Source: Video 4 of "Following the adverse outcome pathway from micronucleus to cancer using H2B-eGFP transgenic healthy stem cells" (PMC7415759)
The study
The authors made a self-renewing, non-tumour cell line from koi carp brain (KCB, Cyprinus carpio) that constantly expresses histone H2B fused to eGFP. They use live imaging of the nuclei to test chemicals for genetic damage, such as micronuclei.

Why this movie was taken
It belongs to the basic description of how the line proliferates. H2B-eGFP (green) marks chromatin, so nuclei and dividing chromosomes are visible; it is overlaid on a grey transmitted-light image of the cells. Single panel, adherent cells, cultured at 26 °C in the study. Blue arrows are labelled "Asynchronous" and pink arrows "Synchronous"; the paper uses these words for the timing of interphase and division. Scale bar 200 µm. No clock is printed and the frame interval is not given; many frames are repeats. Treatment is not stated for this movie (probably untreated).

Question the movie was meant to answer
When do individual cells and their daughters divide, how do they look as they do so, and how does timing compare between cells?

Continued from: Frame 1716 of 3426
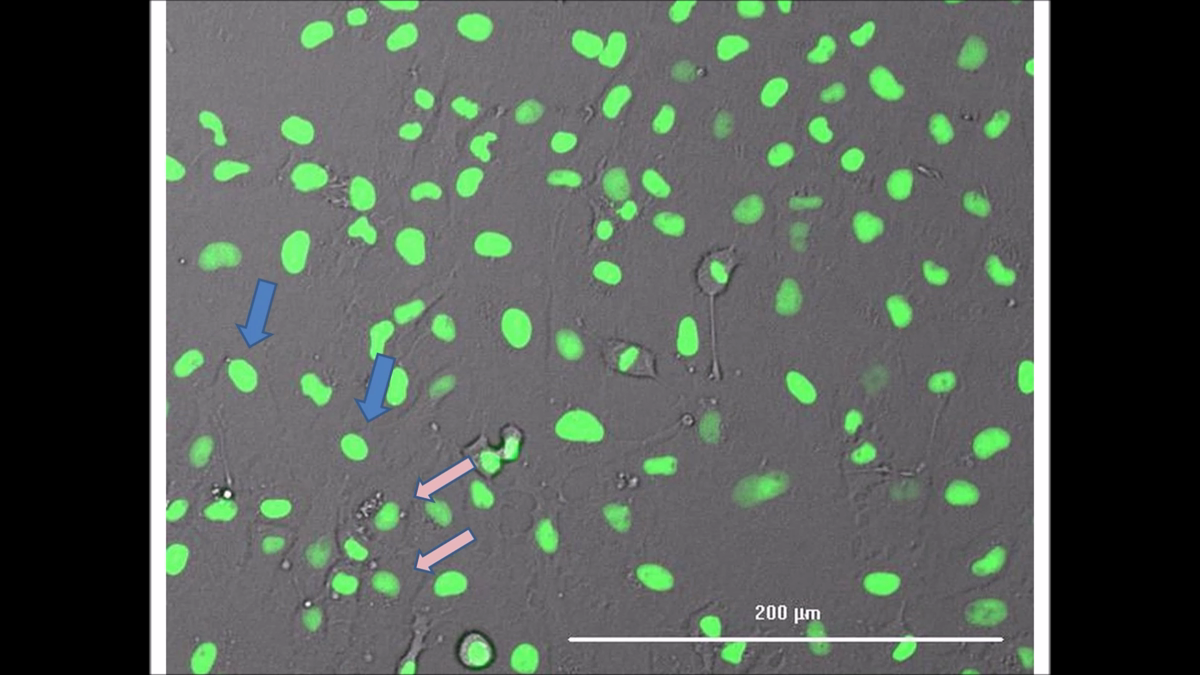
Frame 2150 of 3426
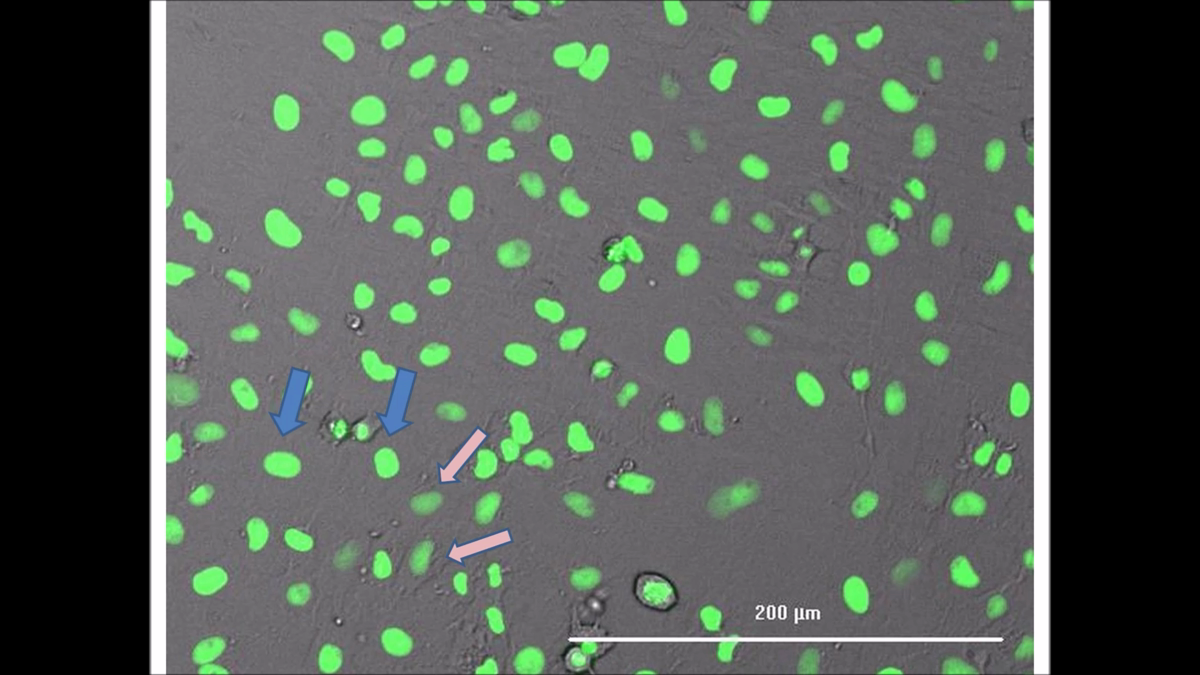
Division keeps moving through the sheet cell by cell. Above the blue-marked sisters, neighbours with large, smooth nuclei entered mitosis in succession, passing through ragged prometaphase chromatin to compact pairs in contracted, anchored bodies, and have produced daughter nuclei. The large nucleus right of the pink-marked pair also divided. Between the blue-marked sisters, another nucleus has become two compact masses, probably telophase.

Two cells break this tempo. One near the lower edge condensed its chromatin early in the interval and has kept it ragged while rounding up without splitting, although others went from prometaphase to daughters quickly. It may be held by the spindle checkpoint over unattached chromosomes. The second, upper-centre, is the recent daughter that had H2B-eGFP fragments beside it: its nucleus turned into a speckled, refractile ball lying against a neighbouring nucleus. With no plate formed, it is probably dying after a faulty division, not arrested in mitosis.

All four marked daughters remain in interphase. Both pink-marked nuclei have dimmed by about a third while typical nuclei kept their brightness, so this pair is losing H2B-eGFP without dividing. The blue-marked pair has come back from about 60 to 48 µm apart, so sisters wander rather than steadily disperse.

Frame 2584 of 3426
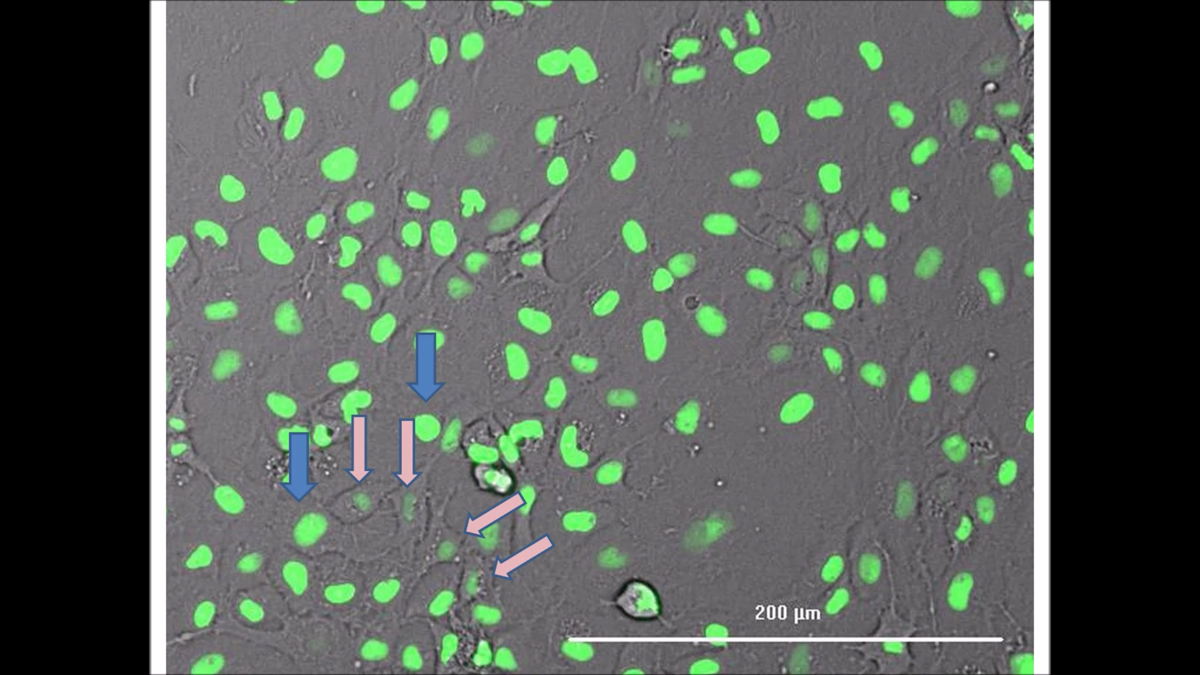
The two pink-marked sisters have now divided almost together, so this lineage stayed in step through a whole cycle. The lower sister entered mitosis first, with ragged prometaphase chromatin while the upper nucleus was still a smooth oval. The upper sister then formed its plate quickly and reached anaphase at nearly the same time, marginally ahead, so the lower one spent longer in prometaphase and metaphase. The lower sister also rounded into a sphere, whereas the upper stayed drawn out and anchored, so mitotic shape is not fixed by lineage. Their four daughters, each with its own arrow, have small, dim nuclei about 20 µm apart within each pair, consistent with early G1. Sisters probably match because they share their mother's growth state and cell-cycle regulators.

The blue-marked sisters were born first but remain undivided, now about 70 µm apart. The order of division has therefore reversed, showing that cycle length differs between neighbouring lineages. Whether the blue-marked sisters match each other is still untested.

Neighbours keep dividing too, and a cell just right of the upper pink-marked pair has rounded up and is splitting. The rounded lower-edge cell still has not split; its condensed chromatin now lies to one side of a pointed, refractile body, so its mitosis is greatly prolonged.

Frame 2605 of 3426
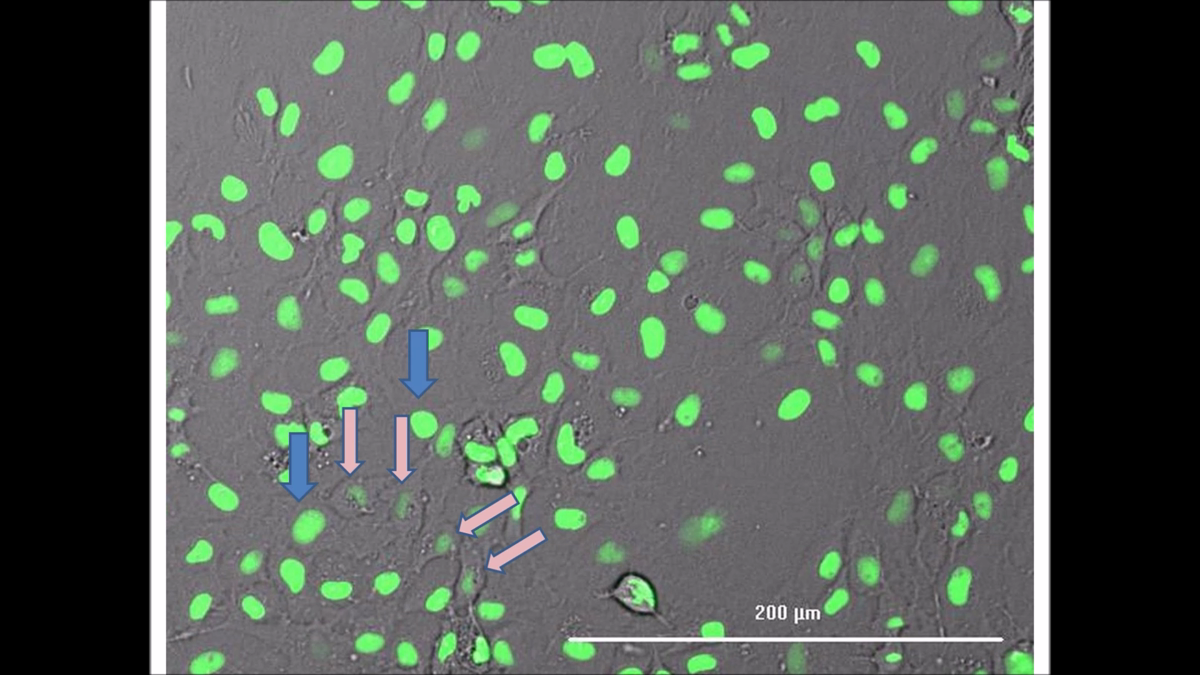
An unmarked cell at the lower right edge has gone through anaphase, while both marked lineages held their stage. Its H2B-eGFP was one short bar in a contracted body with long processes, best read as a metaphase plate. It became two parallel bars about 8 µm apart in one recorded step, and these are now about 16 µm apart. The further separation probably combines spindle elongation with the daughters pulling apart, although no completed cut between them is resolved. Both sets remain narrow and condensed, fitting late anaphase or telophase, with no visible lagging chromatin.

The four pink-marked daughters remain small, dim and about 20 µm apart within each pair, as expected early in G1. The blue-marked sisters are still smooth-nucleus interphase cells about 70 µm apart, so their lineage's delay lengthens.

The pointed, refractile lower-edge cell still has off-centre chromatin and has not divided, even as the new anaphase cell passed it, which still favours arrest or death.

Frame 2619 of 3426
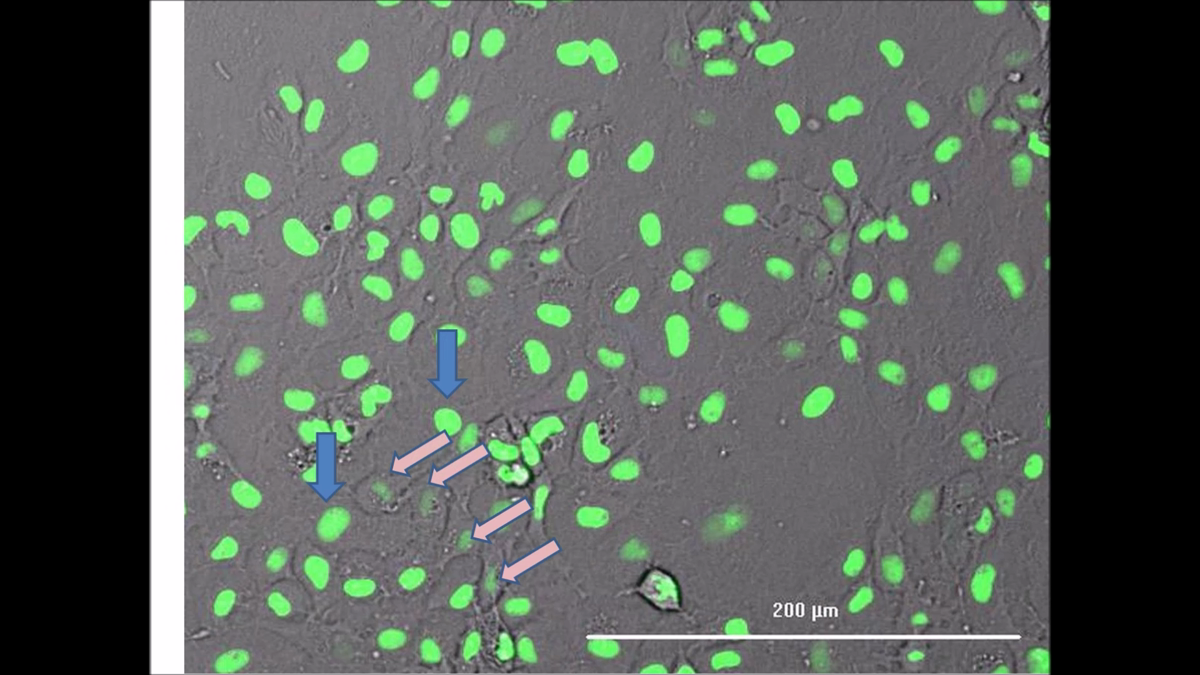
The sheet is in a quiet stretch, with no new mitosis that I can identify. The four pink-marked daughters remain in interphase, probably early G1, and still lie about 20 µm apart within each pair. The upper two have flattened bodies with clear margins and granular cytoplasm around their dim nuclei, so they appear to be settling onto the substrate. Their uneven H2B-eGFP is too faint to separate chromatin texture from overlying granules.

The blue-marked sisters keep smooth nuclei about 70 µm apart, showing no sign of entering mitosis. At the lower right edge, the two chromatin sets stay small and separated by about 17 µm, so the rapid separation has ended and the pair is probably finishing telophase.

The refractile lower-edge cell has become blunter, with a shorter process, but has not divided. It is still changing shape, which fits either mitotic arrest or dying.

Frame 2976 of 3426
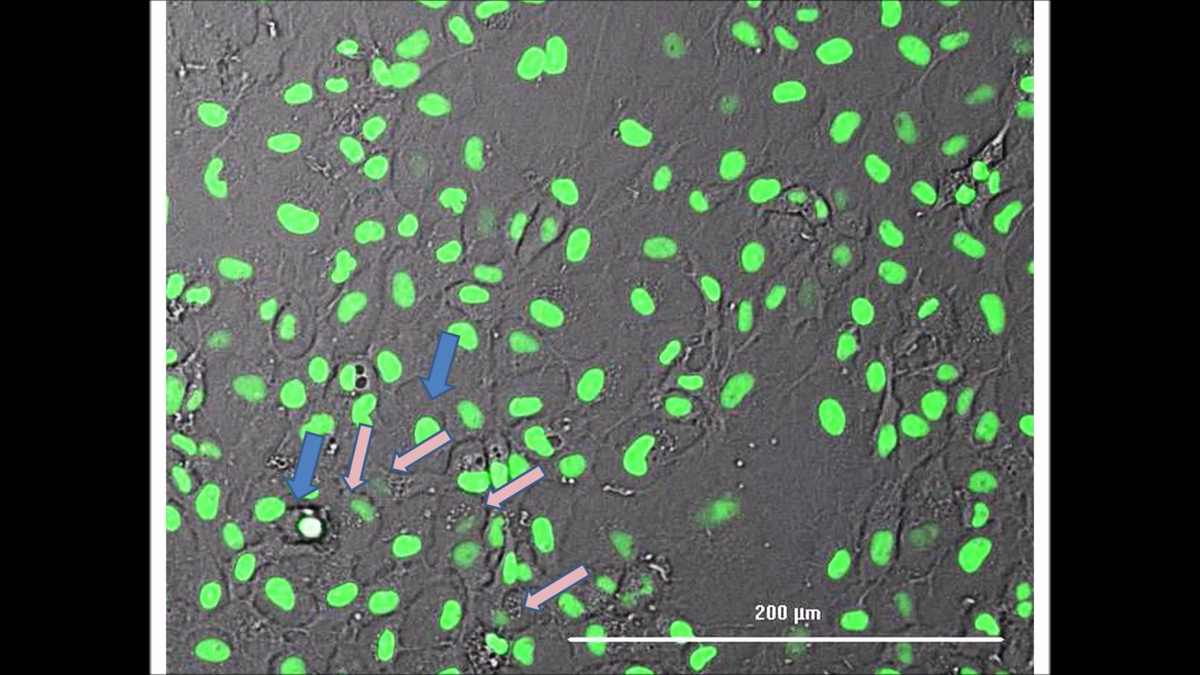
The blue-marked sisters have fallen out of step: the left one has just divided while the right one keeps a smooth interphase nucleus about 70 µm away. The left sister was flat and oval for most of the interval; its nucleus then broke into a prometaphase ring, the body drew in to a sphere, and the chromatin became two masses as the body pinched into two lobes. The products now lie together as one bright, refractile ball, so the second mass is probably hidden. Its mother divided without fully rounding, so rounding differs even within a lineage. Unlike the pink-marked pair, these sisters do not share a cycle length.

The stalled lower-edge cell finally split into two bodies, each with its own H2B-eGFP, so its arrest was very long but not permanent. One daughter nucleus is compact; the other has spread into several dim, patchy pieces, so chromosomes were probably shared or packaged abnormally. Cytokinesis argues against slippage, in which a cell leaves mitosis undivided.

The pink-marked daughters remain dim and in interphase; the lower pair has separated to roughly 50 µm. Elsewhere, at least three right-side cells divided at staggered times, including one with a dim nucleus.

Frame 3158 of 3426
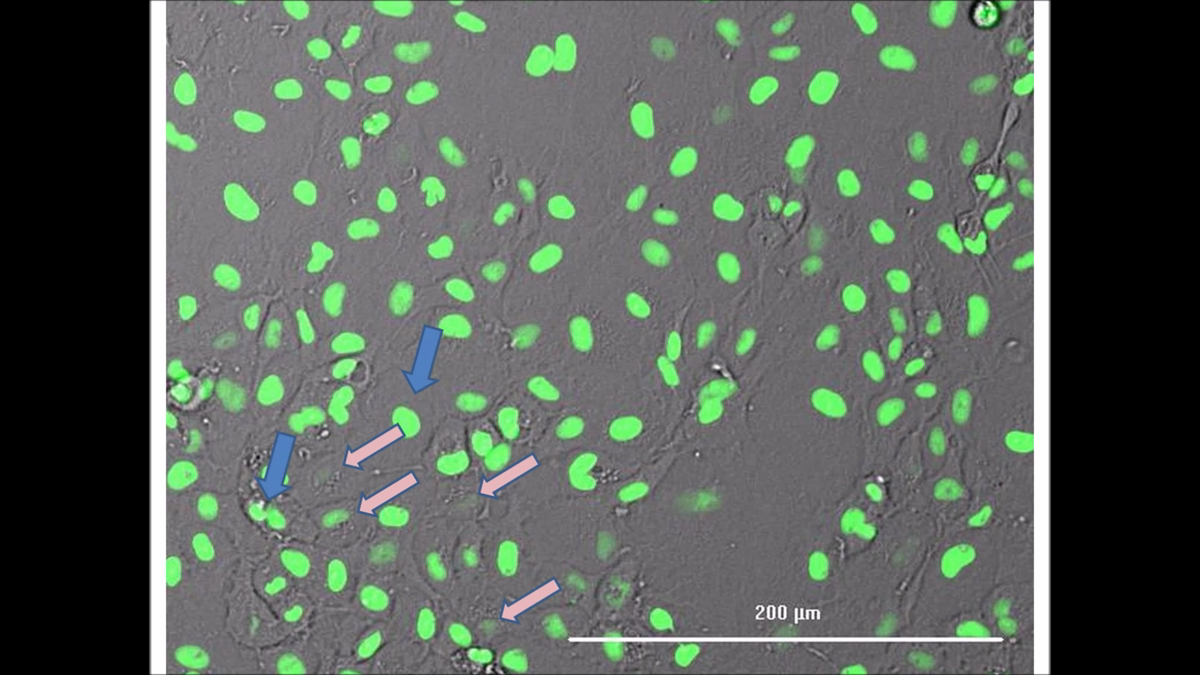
The left blue-marked sister's division is now visible as two small nuclei about 10 µm apart beside refractile material, while the right sister still has a smooth interphase nucleus about 75 µm away. In between, the refractile ball seemed to loosen into one irregular H2B-eGFP mass, but a neighbouring nucleus had slid over it; when the neighbour moved off, two smooth daughter nuclei emerged. With the same mother and much the same medium, the sisters' difference probably reflects unequal inheritance or local contacts.

Just below the left sister, another cell formed a prometaphase-like chromatin ring, then two small nuclei about 15 µm apart in a broad, flat body.

The pink-marked daughters remain in interphase, some barely detectable by H2B-eGFP. Of the two daughters of the formerly stalled cell, one keeps dim chromatin in patches arranged as a rough ring, as expected if its nucleus re-formed in pieces after a faulty division. A refractile sphere with speckled H2B-eGFP at the upper right has not spread or divided and resembles the blebbing cell that detached earlier, so it may be dying.

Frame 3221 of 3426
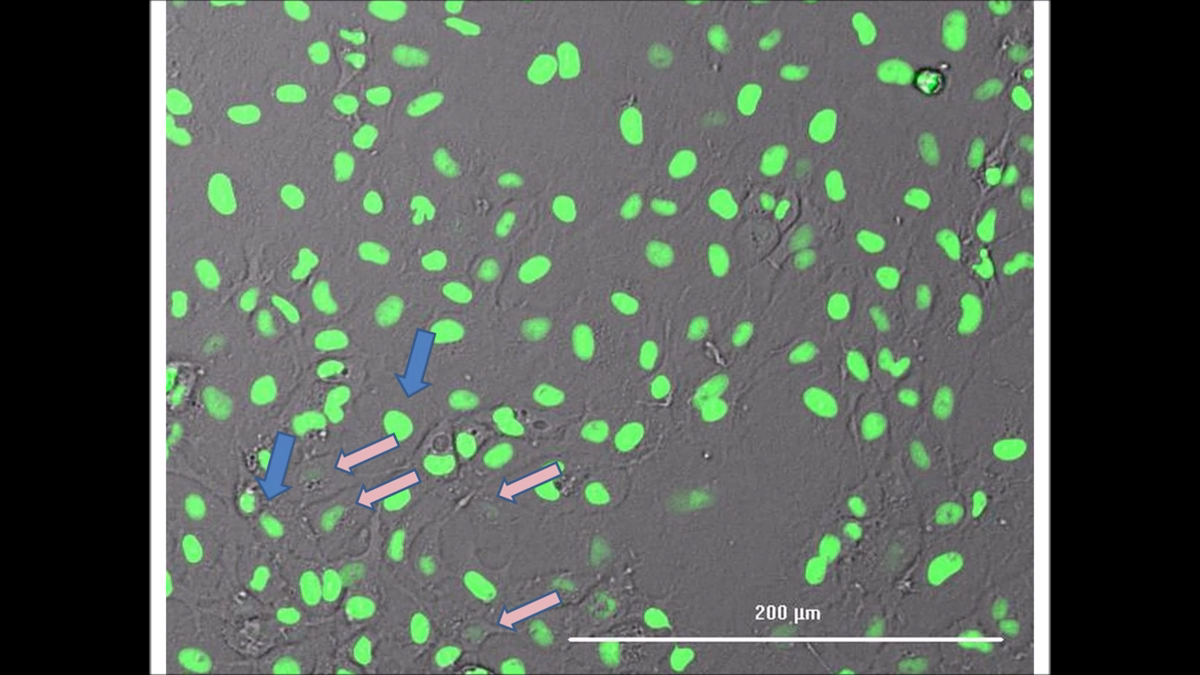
The left blue-marked sister's daughters are now separating as two cells, which settles that it divided while the right sister keeps a smooth interphase nucleus about 75 µm away. The new nuclei have moved from about 10 to 16 µm apart; one is already a plain oval, while the other still lies beside refractile material, so the pair is probably in early G1. The daughters of the cell just below have likewise parted, from about 15 to 21 µm.

Near the upper left edge, an unmarked cell has newly divided: its single elongated nucleus became two small, irregular chromatin sets about 11 µm apart in refractile bodies, probably telophase. The pink-marked daughters stay dim and in interphase, showing no sign of another mitosis.

The refractile sphere with speckled H2B-eGFP has travelled roughly 40 µm without spreading or dividing. It is probably a detached, dying cell carried by fluid or neighbours. The patchy daughter of the formerly stalled cell remains flat, with its chromatin still in pieces around a dim centre.

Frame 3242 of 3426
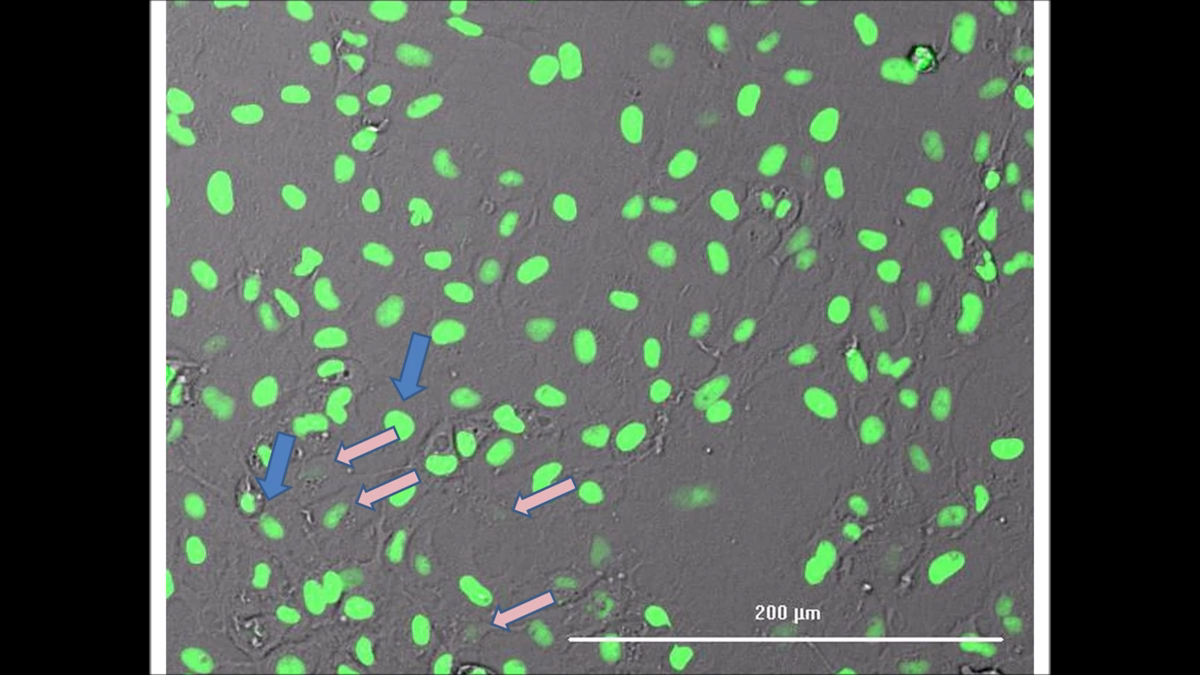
The sheet is in another quiet stretch: I see no new mitosis, and the recently divided cells are settling rather than spreading further. The left blue-marked sister's daughters remain about 15 µm apart, one still beside refractile material, so the early pull that parted them seems to have stopped for now. The upper-left pair also stays about 11 µm apart with small, irregular chromatin. The right blue-marked sister keeps a smooth interphase nucleus, lengthening its lag behind its sister. The pink-marked daughters remain dim and in interphase.

Most movement now comes from interphase cells sliding past one another. Two adjacent nuclei at lower right have drawn together until their H2B-eGFP outlines merge, while an overlapping pair near the centre has begun to part. This is probably overlap between crowded, motile cells, not nuclear fusion.

The refractile sphere has moved another 10 µm or so around its neighbour without spreading, still consistent with a detached, dying cell.

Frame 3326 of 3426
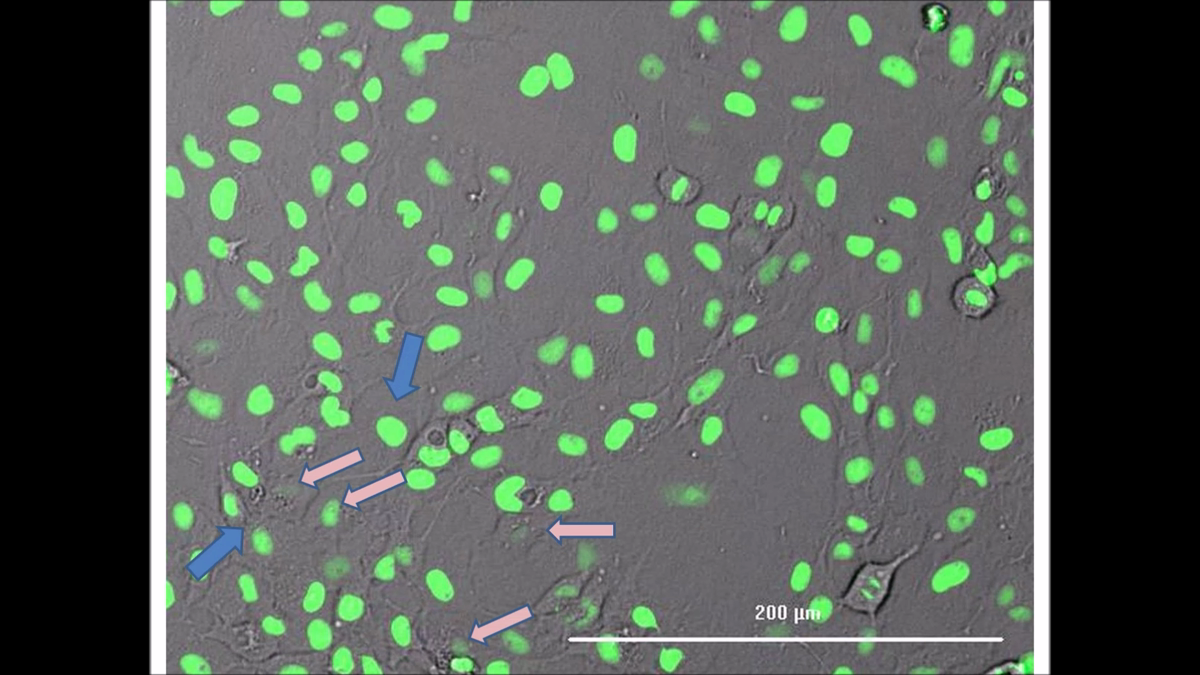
The quiet stretch has ended: several unmarked cells enter mitosis close together, each on its own schedule. Near the lower right, faint H2B-eGFP became a compact, bright clump, then a metaphase plate, and has now split into two parallel bars about 5 µm apart. This anaphase cell probably came from a dim nucleus made visible as condensation concentrated its chromatin. At the right edge and upper centre, two more cells passed from clumped chromatin to short bars, probably metaphase plates, and both bodies are now spherical; the anaphase cell keeps a spindly, anchored outline. Above the right blue-marked sister, a smooth nucleus has just turned ragged, fitting prometaphase.

That sister itself remains in smooth interphase, while the left sister's daughters have moved from about 15 to 22 µm apart, so their separation had only paused. The pink-marked daughters stay dim and in interphase. Near one, a neighbour's oval nucleus became deeply notched around refractile material, again suggesting mechanical indentation.

